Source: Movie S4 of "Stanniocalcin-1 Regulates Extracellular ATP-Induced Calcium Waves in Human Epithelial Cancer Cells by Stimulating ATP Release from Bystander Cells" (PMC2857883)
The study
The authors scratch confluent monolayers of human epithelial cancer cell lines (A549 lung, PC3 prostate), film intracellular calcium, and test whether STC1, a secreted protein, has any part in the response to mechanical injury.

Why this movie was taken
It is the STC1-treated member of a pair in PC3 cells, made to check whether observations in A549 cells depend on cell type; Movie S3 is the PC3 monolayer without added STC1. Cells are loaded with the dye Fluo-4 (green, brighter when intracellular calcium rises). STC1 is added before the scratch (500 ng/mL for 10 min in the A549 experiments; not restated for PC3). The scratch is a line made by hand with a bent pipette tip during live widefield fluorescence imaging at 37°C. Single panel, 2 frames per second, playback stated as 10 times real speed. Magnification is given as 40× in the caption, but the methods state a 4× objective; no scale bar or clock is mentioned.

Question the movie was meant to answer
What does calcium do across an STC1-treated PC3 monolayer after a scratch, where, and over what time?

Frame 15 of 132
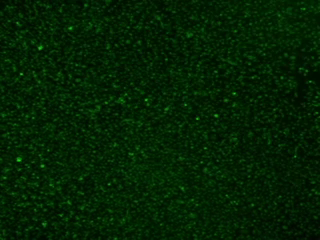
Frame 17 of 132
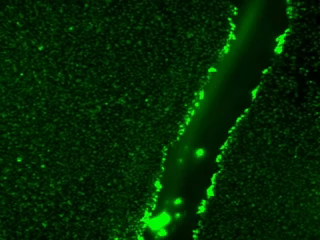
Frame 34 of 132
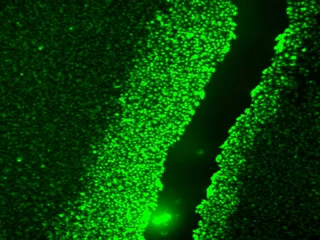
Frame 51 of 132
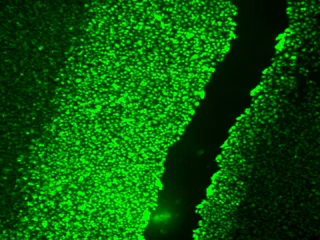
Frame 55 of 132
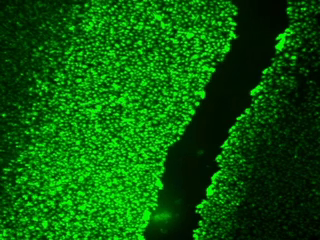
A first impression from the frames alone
The injury wave is one-sided and points the way the medium was already drifting. Seen: the narrower side stalls about six rows deep and dims, while the broader side keeps recruiting cells. Floating specks drift toward the broader side before the scratch and afterward. Inference: flow carries ATP (or another released messenger) downstream and starves the upstream edge. A relay running in flow would also advance downstream and be pinned upstream, so the stalled side may be an arrested front and not simply a weak one. The background treats the monolayer as still and does not mention flow. Flow is therefore a hidden variable in any treated-versus-untreated comparison of wave reach.

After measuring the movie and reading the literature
Injury calcium wave runs with drifting liquid
In one film of a scratched sheet of prostate cancer cells, the calcium wave spreads far on the side toward which the liquid was already drifting and stalls on the other side; whether the drift causes this has not been tested.

The deciding test is missing: nobody reversed or stopped the flow. What follows is alignment in one wound, strong in one of the movies examined.

The one-sidedness is real. By frame 54 the left calcium front is 168 px from the scratch and the right has stopped at 31 px. The left front speeds up from 2.5 to 4.9 px/frame as the right falls to zero. Three thresholds agree, and no stage shift was found at sampled frames before frame 56. Both sides dim near the wound, the right more.

The liquid was already moving. Four of four floating objects in frames 1-9 travel up-left, within about 10 degrees of the wound's leftward normal. In frames 17-54, four of five do so, one crossing from the right sheet over the wound to the left sheet; the fifth barely moves. Four of four later streaks go the same way. The scratch and the panning did not start the drift.

The paper's A549 experiments support an extracellular nucleotide messenger. Drifting liquid should carry that signal left and oppose it on the right. An accelerating downstream front and a flat upstream front fit this better than plain diffusion. I put flow as a main cause in this movie at about 60%.

Several measurements go the other way. The left already led 46 to 16 px by frame 20, too soon for slow near-cell drift, so tip stirring or deposited lysate probably helped. After frame 99 the front slows to about 2.5 px/frame while floating objects still move at about 5. In untreated PC3 cells (S3), with slow leftward drift, the right front was ahead through about frame 49 and the left only later. In S1 the right went farther, with no measurable flow. S2 is left-dominant but truncated, and S5 has almost no wave. Passive transport and a flow-carried relay give the same shape here.

The paper mentions neither flow nor sidedness. It does not state which side was measured, and its arrows lie on one side, in Figure 1A the broad one. The treated PC3 movie shows faster drift than its control movie, so that single pair cannot separate STC1 from flow. This does not overturn the STC1 result, which also rests on ATP-addition assays. The nearest opened work attributes distal astrocyte waves to passive extracellular ATP spread (PMC5640625). What remains new is one epithelial scratch wave closely aligned with ambient drift, a new case of a known kind.

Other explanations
1. Tip stroke: stirring or lysate thrown to the left, or more shear on the left sheet. About 25% as the main cause, likely a contributor. For: immediate left lead, dye streak along the left of the wound and a bulge beside debris; S1 and the early S3 asymmetry could be the same effect. Against: a one-off deposit should give a slowing front, but the left front speeds up to frame 54.
2. Local cell differences, about 12%. For: right sheet darker at baseline, and near a bare patch. Against: right cells do respond, F/F0 up to 3.2. Responsiveness farther right was not tested.
3. Flow-carried relay, arrested upstream (the first reader's alternative): a version of the favoured account. The plateau near 3.6-4 far from the wound fits it, and fits a saturating ATP dose equally.
4. Display, stage or frame-edge artefact, under 3%.
5. Panning as the origin of the drift: excluded, since drift is present in frames 1-9; panning from frame 56 could alter the late flow and front.

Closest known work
Nearest opened: PMC5640625 (passages read). Astrocyte waves whose distal part is attributed to passive extracellular spread of continuously released ATP across cell-free areas, without regeneration. Same: soluble ATP carries the distal wave. Different: astrocytes, and the passages read do not treat ambient medium drift or upstream stalling.
PMC2857883 (source, opened): same movie, no mention of flow or sidedness.
PMC5874059 (abstract only, a check, not opened): imposed flow carries cAMP in Dictyostelium and parallel wave speed rises with flow; different messenger and organism.
PMC9586480 (citation only, a check, not opened): by title, bulk flow mediates plant calcium waves.
Hassinger et al. 1996 PNAS (reference in PMC5640625; not opened): from memory, superfusion biases astrocyte waves; a lead only.
Left as new: one example of an epithelial scratch wave strongly aligned with drift in a dish with no perfusion described. Six searches found none, a limited search.

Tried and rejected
Antisymmetric cross-correlation of filtered frames recovers up-left flow in main frames 1-9 and 99-127, but is mixed with front motion in frames 18-55 and near noise in S1-S3, so a null there is not evidence of still medium. Time-coloured streak maps worked better. S3's early bright speck moves about 1 px/frame left, then changes brightness and stays still, so it was not relied on. Micrometre conversion was not used: no scale bar in the main movie and inconsistent magnification.

